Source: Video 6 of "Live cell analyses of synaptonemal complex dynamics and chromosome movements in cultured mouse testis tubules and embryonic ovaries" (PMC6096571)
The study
The authors made transgenic mice expressing mCherry-tagged SYCP3, a protein of the chromosome axes (lateral elements of the synaptonemal complex), and filmed meiotic cells inside cultured testis tubule fragments and embryonic ovaries to follow chromosome and nuclear movements.

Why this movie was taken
It is one of five close-ups, each following a single bivalent (a pair of homologous chromosomes) in a diplotene spermatocyte, the stage when paired axes come apart. The male is Sycp3+/− and carries CSYCP (mCherry fused to the N-terminus of SYCP3), alongside untagged SYCP3. CSYCP is shown in gray/white and marks the chromosome axes. Living tubule fragment at 33 °C, Airyscan confocal, one plane, one frame every 30 s for 4 min 30 s; clock printed in the frames. The green arrowhead was added by the authors to mark the position they followed. Single panel, cropped; no scale bar in the frames. Neighbouring axes are also in view, and material can move out of the plane.

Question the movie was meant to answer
How does the association between the two axes of this bivalent change over time, if at all, where along its length, and how steadily?

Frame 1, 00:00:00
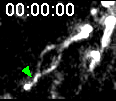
This diplotene spermatocyte is taking apart the synaptonemal complex that had zipped its homologous chromosomes together. Each homologue, a pair of sister chromatids, is organised as loops along a protein axis containing SYCP3, so CSYCP traces the axes but not the chromatin or the central-region proteins. In pachytene, SYCP1 transverse filaments hold the two axes about 100 nm apart. In fixed mouse spermatocytes these filaments leave the chromosome arms in diplotene, but short SYCP1-containing remnants last longest at paired centromeres and at developing chiasmata, the crossover sites held by sister cohesion (PMC3386176, PMC3386160). The movie probes whether the axes, once apart, stay apart, or whether their association shifts over seconds to minutes in a living nucleus.

The bivalent is already partly desynapsed: its two axes bow apart through the middle, enclosing an open loop, and converge on either side. At the arrowhead they meet at a fork and continue as one short segment to a bright terminal knob; at the opposite end they merge into a thick, intense stretch. The knob is probably SYCP3 concentrated at a chromosome end; in mouse diplotene it accumulates strongly at the centromeric end of these telocentric chromosomes (PMC3386176), though nothing here marks centromeres. The joined segment could be remaining synapsis, a paired centromeric end, a chiasma, or axes lying too close to resolve; one still frame cannot distinguish these. The separated axes look thin and uneven, perhaps because parts leave the focal plane or because SYCP3 is thinning along the arms.

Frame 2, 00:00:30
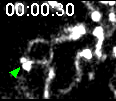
The bivalent keeps its overall topology while its axes rearrange within 30 s: the open loop is now rounder and about a third wider, and its two axes still converge at either end. The largest change is at the arrowhead. The short joined segment that led from the fork to the knob is no longer resolved, and a compact, two-lobed CSYCP body sits directly at the base of the loop. The end has probably tilted or folded so that the segment is seen end-on, because the axes around the loop have not lengthened, as they should if the segment had simply unzipped. Alternatively, the fork has opened toward the tip, each lobe being one homologue's axis end, which would suit the wider loop; the left axis fades just short of the smaller lobe, so this is unproven.

Toward the thick end, the joined stretch has become fainter and more diffuse, through partial separation or tilt. Neighbouring axes also shift, and one now appears below the loop, near its corner, so chromosome movement or a change of focal plane contributes. The bivalent is flexible, but loss of synapsis is not yet shown.

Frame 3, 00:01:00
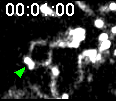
The bivalent keeps its partly desynapsed arrangement: for a second interval its axes enclose a loop of similar size and stay linked at the arrowhead, so the separated middle neither zips up nor visibly spreads. The arrowhead CSYCP body is now a short rod of two more equal lobes, the left axis aiming at one and the lower axis, faintly, at the other. That layout suggests two homologous axis ends lying side by side and still connected. The axes around the loop are no longer than before, however, so if the former joined segment had unzipped it must also be tilted or folded out of view. Whether residual synapsis, paired centromeres, a chiasma or simple proximity holds the ends remains open.

Toward the thick end, a brighter strand and a fainter one now flank a dim gap, suggesting that the axes are parting locally there, although tilt could expose the same gap. The break between this stretch and the left axis is probably an axis leaving the plane.

Neighbouring axes change far more, one rod becoming a rounded knob and mass beside another bright end. Chromosomes are therefore probably moving or tilting individually, rather than the whole nucleus simply shifting.

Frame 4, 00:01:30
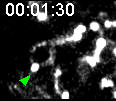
The bivalent's two axis ends remain associated at the arrowhead, and their contact now looks tighter: the two-lobed CSYCP rod has become a single round knob, displaced slightly with the end of the loop. The lobes may have drawn together, or the pair may have rotated so that one lies over the other; one plane cannot separate these. Either way, the change shows a flexible connection, not proof of renewed synapsis. The middle stays open, its axes bowed around a loop of similar size, so any closer contact is confined to the end. The left axis is faint just above the knob, probably dipping out of focus.

At the thick end, the strands that flanked a dim gap now appear as one tapering stretch leading to a narrower, two-lobed body. The parting suggested at 00:01:00 was therefore either brief or a tilt effect, and is not progressive separation. Neighbouring axes rearrange at the same time, so chromosome motion is probably reorienting this bivalent too.

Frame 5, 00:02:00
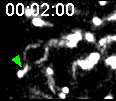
The bivalent's two homologues stay linked at the arrowhead, where the round CSYCP knob has extended into a knob on a short stem, much like the first frame. The axes around the loop have barely shortened while this stem reappeared, so a fold or tilt that hid the stem and has now reversed explains the change better than zipping-up of the loop within 30 s. Side-by-side axis ends at 00:01:00 remain possible if the end was splayed and folded at once. The stem is brighter than either separated axis, which fits two axes lying together but also SYCP3 enriched at a chromosome end. The left axis now runs almost to it, while the other stops short across a dim gap, so a focal dip or local loss of contact remains possible on that side.

The middle remains open. Toward the thick end, the stretch has broadened and shows dim internal gaps again, so its apparent separation fluctuates, probably with orientation.

Most neighbouring axes shift in broadly the same direction while also turning or changing shape. Whole-nucleus movement therefore probably adds to individual chromosome motion here, swinging the bivalent without undoing its linkage.

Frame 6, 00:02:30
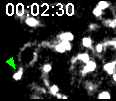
The bivalent stays linked at the arrowhead while its open middle draws in: the inner axis lies nearer the outer one, making a smaller, narrower loop. Homologues can evidently change apparent spacing within 30 s while remaining unsynapsed, although tilt could narrow the loop in projection. The thick end also moves closer to the arrowhead knob, so the whole bivalent has probably folded or tilted rather than zipped up from a fork.

The CSYCP knob keeps its short stem, so the linked end persists, but both axes fade before reaching it and the fork cannot be traced. Toward the thick end, the outer axis now runs almost continuously into a slimmer, beaded stretch, which supports my view that its earlier break was a focal dip. The thick end itself shows a deep cleft between lobes, either parting axes or a fold.

Neighbouring axes mostly drift the same way, but by unequal amounts, and one compact mass opens into an arch. Shared nuclear movement therefore continues alongside individual chromosome bending or rotation.

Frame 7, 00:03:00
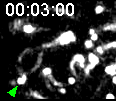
The bivalent's open middle widens again while both ends stay linked: the inner axis, now traceable over a longer stretch, has swung away from the outer one, undoing most of the narrowing at 00:02:30. The homologues' spacing is therefore fluctuating, or the loop has tilted back into view; neither implies steady zipping or unzipping.

At the arrowhead, the stem has given way to a compact, notched CSYCP knob, as at 00:00:30, with a faint bridge to the outer axis. This end again seems to pivot or fold without letting go, although the inner axis still fades short of it. At the thick end the cleft has closed into one wedge, tapering to a strand that nearly meets the inner axis. The cleft was thus not progressive parting.

Most neighbouring axes drift together, but the thick end does not follow, and the neighbouring arch has resolved into a hook and a separate rod, so individual chromosomes are moving too. Below the loop, another knob now trails two thin strands, possibly parted homologous axes.

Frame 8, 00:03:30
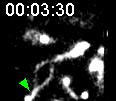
The bivalent's linkage at the arrowhead is still intact and now easier to trace: the compact CSYCP knob has drawn away from the loop on a longer, straight stem, and the inner axis runs unbroken into it while the outer axis rejoins faintly at a fork. The stem is brighter and thicker than either separated axis, as expected if both homologues lie in it, though SYCP3 enrichment near a chromosome end could add to this. This supports a pivoting or folded end that has swung back into the plane. Some re-association of the axes could also lengthen the stem, since the loop is narrower and its axes slightly shorter, but tilt would do the same.

At the other end both axes now visibly converge on the beaded strand leading into the thick end, which shows no cleft, so the open middle lies between two persistent joined regions.

The whole field has shifted toward the edge of the recorded image, which has come into view. Re-cropping alone could not bring the bivalent nearer that edge, so the nucleus, the whole cell or the tubule has probably moved. The arrowhead knob and the thick end shifted by different amounts, so the bivalent also straightened. The neighbouring knob below the loop now trails one strand, leaving my suggestion of parted axes there unconfirmed.

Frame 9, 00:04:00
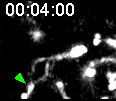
The bivalent keeps both linkages while its unsynapsed middle bends. The inner axis changes from a smooth bow to a sharp kink, making the loop squarer though about as wide. The stem between fork and CSYCP knob keeps nearly the same length, so the possible re-association at 00:03:30 has not visibly continued as zipping. Both axes still aim at the fork but are faint just before it, probably through focus. Persistent synapsis, paired centromeres, a chiasma or close alignment could each hold the stem.

A faint strand now runs beside the inner axis. It could be movement during the scan, out-of-focus material or, more speculatively, locally separated sister axes.

Both axes still converge on the beaded strand leading to the thick end, which is now a more compact oval without a cleft, probably through rotation. Neighbouring knobs move in different directions and one dims, supporting individual chromosome motion. The edge of the recorded field is out of view again, so shared displacement in this interval could be cell movement, re-cropping or both.

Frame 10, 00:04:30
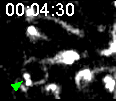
The bivalent ends the movie with its middle still unsynapsed and reopened widely: the loop becomes more than half as wide again within 30 s, while the bivalent shortens by about a third from end to end. At the arrowhead, the stem and knob have given way to a compact, two-lobed CSYCP body beside the loop, as at 00:01:00. The inner axis reaches its lower lobe, while the outer axis fades well short of the upper one. The end may have folded back, or each lobe may be one homologue's axis end. The axes have lengthened far less than unzipping the whole stem in the plane would require, so some folding or tilt is likely either way. Linkage is likely but less directly traceable than at 00:04:00, and a faint body just beyond is unassigned.

The thick end has moved toward the loop, and its joined stretch has become a broad, grainy wedge, probably through tilt. New axes appear above while the loop dims, so a shift in focal plane contributes, although neighbouring knobs also change shape individually.

Across 4.5 min, the homologues' spacing and the loop's shape fluctuate between two associated regions, without steady zipping or unzipping. CSYCP alone cannot distinguish residual synapsis, paired centromeres and chiasmata.

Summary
In diplotene, homologous chromosomes lose the SYCP1 filaments that held their axes together. In fixed mouse spermatocytes, short synapsed remnants last longest at paired centromeres and developing chiasmata (PMC3386176, PMC3386160). CSYCP reports only the SYCP3-containing axes. In this bivalent they are already apart in the middle at 00:00:00, with associations on both sides: a short stem and knob at the arrowhead, and a thick stretch at the other end.

The middle never closes, but its spacing fluctuates: it widens at 00:00:30, narrows by 00:02:30, widens at 00:03:00, narrows and kinks by 00:04:00 and reopens at 00:04:30. The arrowhead end alternates between compact bodies (00:00:30–00:01:30, 00:03:00, 00:04:30), several of them two-lobed, and a knob on a stem (00:00:00, 00:02:00–00:02:30, 00:03:30–00:04:00). The thick end alternates between a tapered wedge and a broader, sometimes cleft mass. Neighbouring axes drift together and also move individually, so cell or nuclear motion, chromosome motion and focal change reorient the bivalent throughout.

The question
Partly answered. The middle stays open throughout, with fluctuating spacing. Association at the two flanking regions changes appearance unsteadily and reversibly within 30–60 s, without steady zipping or unzipping over 4.5 min.

The arrowhead end shows this best. The axes share a stem at 00:00:00 and 00:03:30, whereas two lobes lie side by side at 00:00:30, 00:01:00 and 00:04:30, each possibly one homologue's end. Two observations pull apart. The loop is widest in just those three frames, as if its base had opened. Yet the axes around it do not lengthen when the stem disappears, nor shorten much when it returns, as expected if the end tilts or folds. Companion movies make opening plausible: in Video 5 each homologue ends in its own knob, and in Video 8 a knob on a stem becomes a U with one axis reaching each arm. Opening and re-association combined with tilt would fit both, but a single plane cannot decide, and CSYCP cannot separate synapsis, centromere pairing and chiasmata.

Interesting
1. Several axes, including this bivalent's, end in CSYCP bodies much brighter than the thin axes. SYCP3 enrichment at centromeric ends in diplotene is known from fixed cells (PMC3386176), and live GFP-SYCP3 also accumulates at axis ends (PMC4263375), so this is probably not an artefact of this transgene alone. Mouse chromosomes are telocentric, so at most one of this bivalent's two bright ends should be centromeric; the other may be overlap or axes seen end-on. Test: stain for centromeres, telomeres and endogenous SYCP3, with and without the transgene.

2. The two ends often change together: both are extended at 00:00:00 and 00:03:30, and both compact or broad at 00:01:00 and 00:04:30. Whole-bivalent tilting is only part of the cause, because in the first minute the arrowhead side shortens by about 40% and the thick-end side hardly at all; local bending or tension could add to it. I am moderately sure of the pattern, not its cause. Test: fast volumetric imaging with labelled SYCP1 and telomeres.

3. Chromosomes still move individually in diplotene, on top of shared drift. In cultured spermatocytes, nuclear rotation almost stops and telomeres slow by diplotene as SUN1 leaves them, while the earlier rapid movements depend on microtubules (PMC4263375). The motion here could be remaining telomere pulling, nuclear shape change, or passive jostling in the tubule. I am fairly sure of the motion, not its source. Test: track volumes against a nuclear-envelope marker, with and without microtubule, actin or dynein inhibitors.

